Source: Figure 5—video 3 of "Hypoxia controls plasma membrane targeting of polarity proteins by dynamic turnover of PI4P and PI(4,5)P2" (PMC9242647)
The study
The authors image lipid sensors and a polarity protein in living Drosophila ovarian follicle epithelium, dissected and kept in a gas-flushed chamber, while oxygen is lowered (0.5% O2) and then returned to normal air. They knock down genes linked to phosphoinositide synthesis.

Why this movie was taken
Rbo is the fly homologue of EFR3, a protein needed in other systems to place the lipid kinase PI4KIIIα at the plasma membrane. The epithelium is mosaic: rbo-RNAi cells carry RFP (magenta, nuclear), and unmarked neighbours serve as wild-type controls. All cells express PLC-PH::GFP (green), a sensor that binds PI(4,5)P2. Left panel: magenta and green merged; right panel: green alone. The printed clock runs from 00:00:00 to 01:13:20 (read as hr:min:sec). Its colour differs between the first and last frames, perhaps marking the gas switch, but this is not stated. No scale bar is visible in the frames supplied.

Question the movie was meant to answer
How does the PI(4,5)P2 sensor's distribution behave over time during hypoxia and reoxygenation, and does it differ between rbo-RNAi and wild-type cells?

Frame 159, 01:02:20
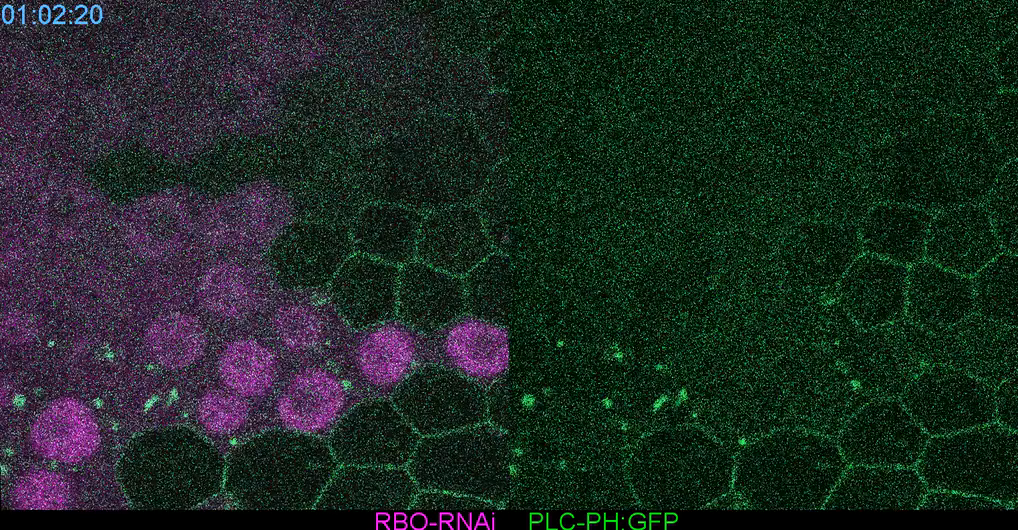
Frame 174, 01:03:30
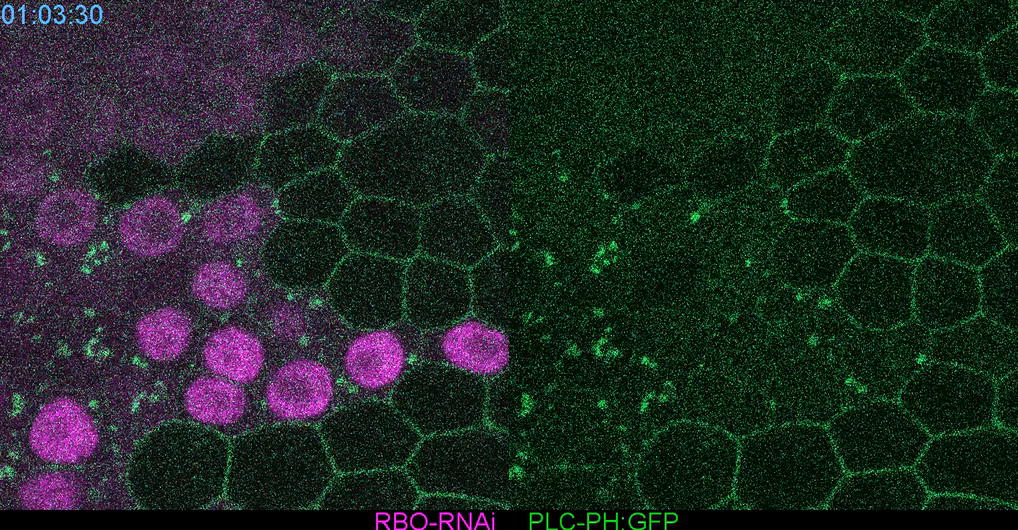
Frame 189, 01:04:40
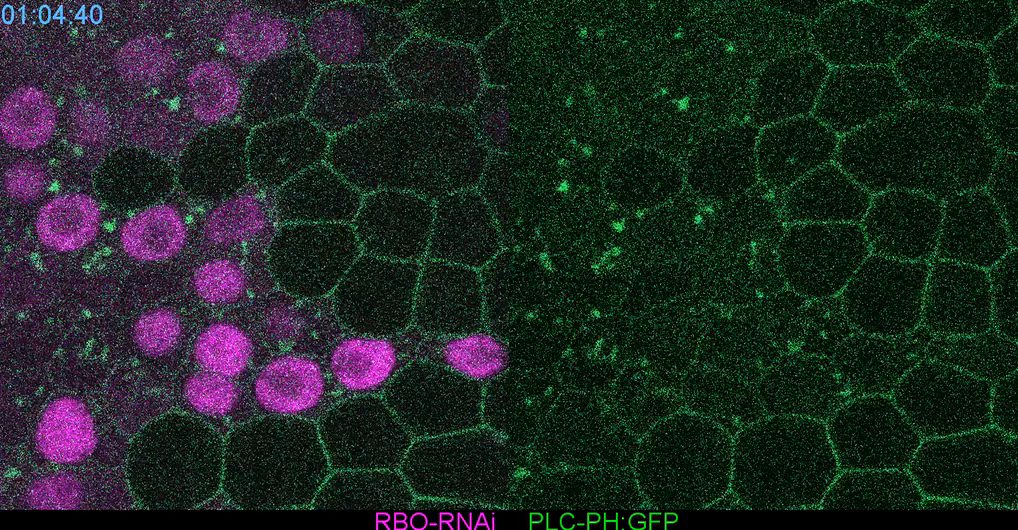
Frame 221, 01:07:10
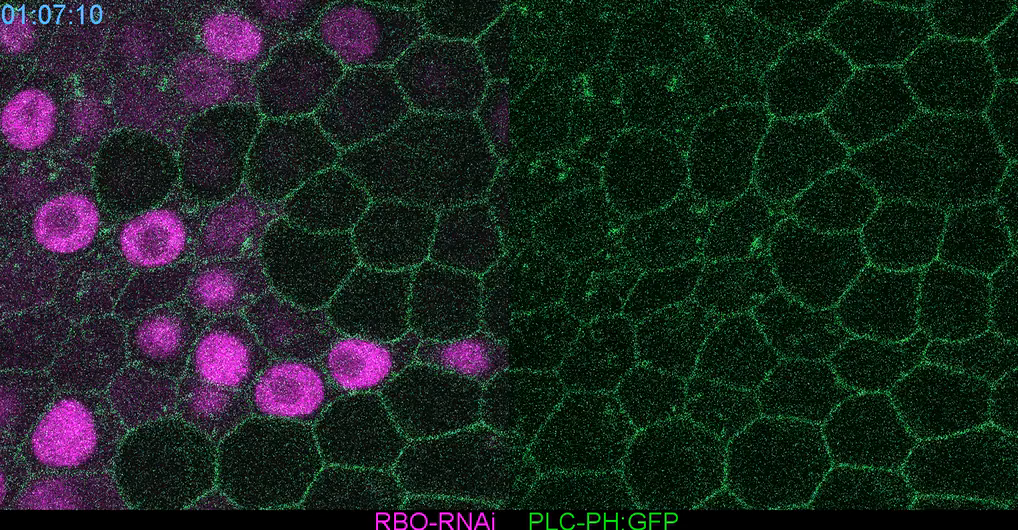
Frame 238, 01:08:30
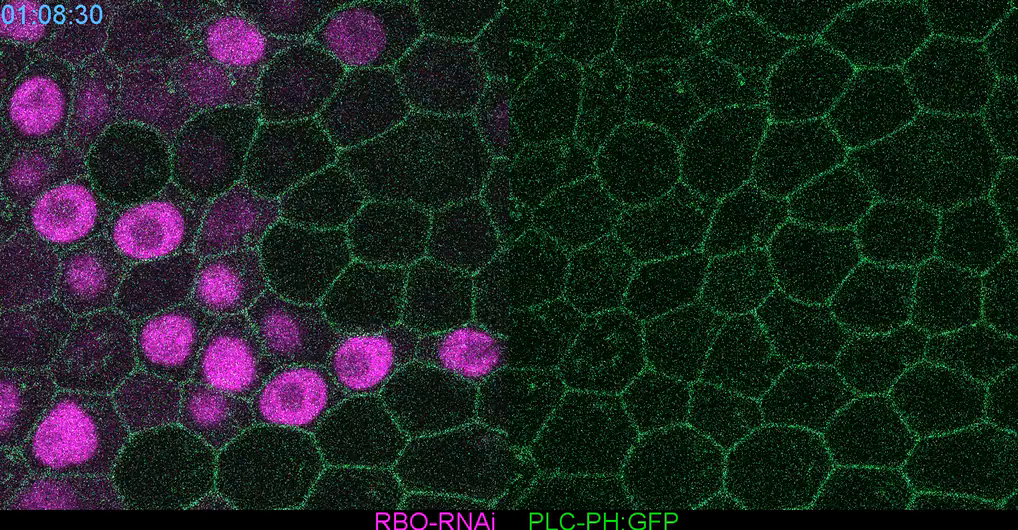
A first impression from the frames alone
Controls expand and knockdown cells shrink during recovery, then both relax. Seen: controls round up around the time their outlines return, spread into the clone to about a quarter above their starting area (earlier measurement), and relax as knockdown borders refill. Knockdown cells do the opposite. Inference: PI(4,5)P2 may allow return of cortical tension, or of ion transport and volume regulation, so cells with different lipid levels compete mechanically for space. Established: PI(4,5)P2 supports actin attachment and many channels. One plane cannot separate volume from shape.

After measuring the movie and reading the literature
Recovering normal cells briefly crowd slower knockdown neighbours
In one movie of a fly ovary cell sheet, when oxygen returns the normal cells widen by about a fifth in the imaged plane while neighbouring rbo-knockdown cells narrow, and most of the change is gone within about thirteen minutes.

What is missing comes first. The reading needs volumes from z-stacks, a neutral RFP clone, a tension measurement and energy timing in controls. None could be run here, so cause is untested.

What is seen: in this mosaic ovarian sheet, reoxygenation restores PI(4,5)P2 sensor at cell borders in a wave, in controls first and rbo-knockdown cells later. Cell areas change with it. About six minutes after the clock changed colour, 12 of 12 controls exceeded their starting area (mean 1.23), and 17 of 18 clone cells did not (mean 0.84). By thirteen minutes the means were 0.99 and 0.94, so the clone had not fully returned. Before hypoxia the measurement varied by 2%. Twelve controls gained 21% while fourteen clone cells lost 19%, with the total within about 5%. A closed control pocket outlined by RFP haze did not grow during hypoxia. Bulging into the clone is visible, but rounding is strong only in some controls. One edge control never widened.

Later outline return went with later area peak (16 controls, Spearman 0.82). Oxygen, energy and lipid share the same wave, so this does not single out PI(4,5)P2. RFP re-entered nuclei before the outline in 10 of 13 clone cells, and together or later in 3. It generally came after the nearest control's outline, so slow energy recovery is not excluded.

The other five movies narrow the claim: none shows the strong form. In PI4KIIIa-RNAi mosaics 3 of 10 controls rose by 13-16% and seven did not; one or two clone cells narrowed. In rbo-RNAi Lgl, 4 of 7 controls rose 7-12% and the clone did not narrow. In PI4K-3KD, 3 of 3 usable controls grew and stayed large. Wild-type cells were at most 9% above their final size. The rbo P4M movie could not be measured. Lipid delay alone therefore does not predict the size of the change.

I think recovery out of step is the likeliest account: early cells gain pressure or lose height and push on slack neighbours. Height or focus change is the main rival; nuclear sections of 11 clone cells also shrank, to 0.81 of their start. Frame stabilisation cannot give opposite changes by genotype.

The paper shows frames from this period (Figure 5), but the text I read discusses only sensor location. Figures 2 and 3 were also seen; the supplements were not opened. It is the only paper I opened; abstracts found by searching gave no match.

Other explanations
1. Plane or height effect (30%): shorter cells, a tilt or a focus shift exaggerate area in one plane. For: clone nuclear sections shrank to 0.81 of start in 11 cells (0.87 of end, p=0.21); no z-stack. Against: opposite changes following genotype borders and per-cell timing are not readily given by one rigid shift.
2. General reoxygenation swelling, genotype mattering only through timing (30%, overlaps the best explanation). For: controls away from the clone also widen; wild-type sheet shows a slight excess. Against: that excess is at most 9%, measured against the end frame because baseline matching failed.
3. Slow energy recovery in the clone rather than lipid delay (20%). For: RFP return is later than the nearest control outline. Against: it precedes the clone's own outline in 10 of 13 cells.
4. Segmentation or stabilisation artefact (under 5%). Whole-frame stabilisation cannot itself enlarge one genotype and shrink the other; contours match visible borders.
5. Neutral effect of the RFP or knockdown driver (about 5%): untested; no neutral-clone movie was opened.

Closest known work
Nearest and only paper opened: PMC9242647 (the source). Same cells and movie; reports delayed PI(4,5)P2 recovery and transient puncta in rbo-RNAi cells. Left as new: the opposite, mostly reversible area change of the two genotypes, in one movie.
Seen as search abstracts only, not opened: PMC6842001, Sktl/PI(4,5)P2 in larval wound closure, no hypoxia or reversible crowding. PMC7263567, integrins and basal actomyosin in follicle cell shape, no lipid or oxygen change. PMC8443275, variant stem cells mechanically compress wild-type ones, but this is growth-driven and ends in elimination. PMC7604339, TRPM4 and hypoxic oncotic cell death, no neighbour crowding.
Swelling after ischaemia and reperfusion is general established knowledge. Seven searches of open titles and abstracts found no transient area exchange between genotypes on reoxygenation; that is a limited search.

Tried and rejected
Automatic seeding split cells; replaced by hand seeds. A check ran out of time; finished in a check. PI4KIIIa tracking was spoiled by filler seeds and redone, where control j and several clone cells still failed. Fragmented tracks were left out, including PI4K-3KD b, d, e, f, h, i and most of its clone, and rbo Lgl c, h, j, k, A, I. Clone areas before outlines return are guesses in haze. Baseline matching in the wild-type movie failed (distances mostly 20-40 px). Nuclear area gives no clear answer on plane shift. Three of 13 RFP timings (G, L, M) ran against the usual order; two of these nuclei had low contrast. Final views of Figure 5 (zoom), Figure 7 supplement 1 and the MDAR checklist were refused for lack of calls.

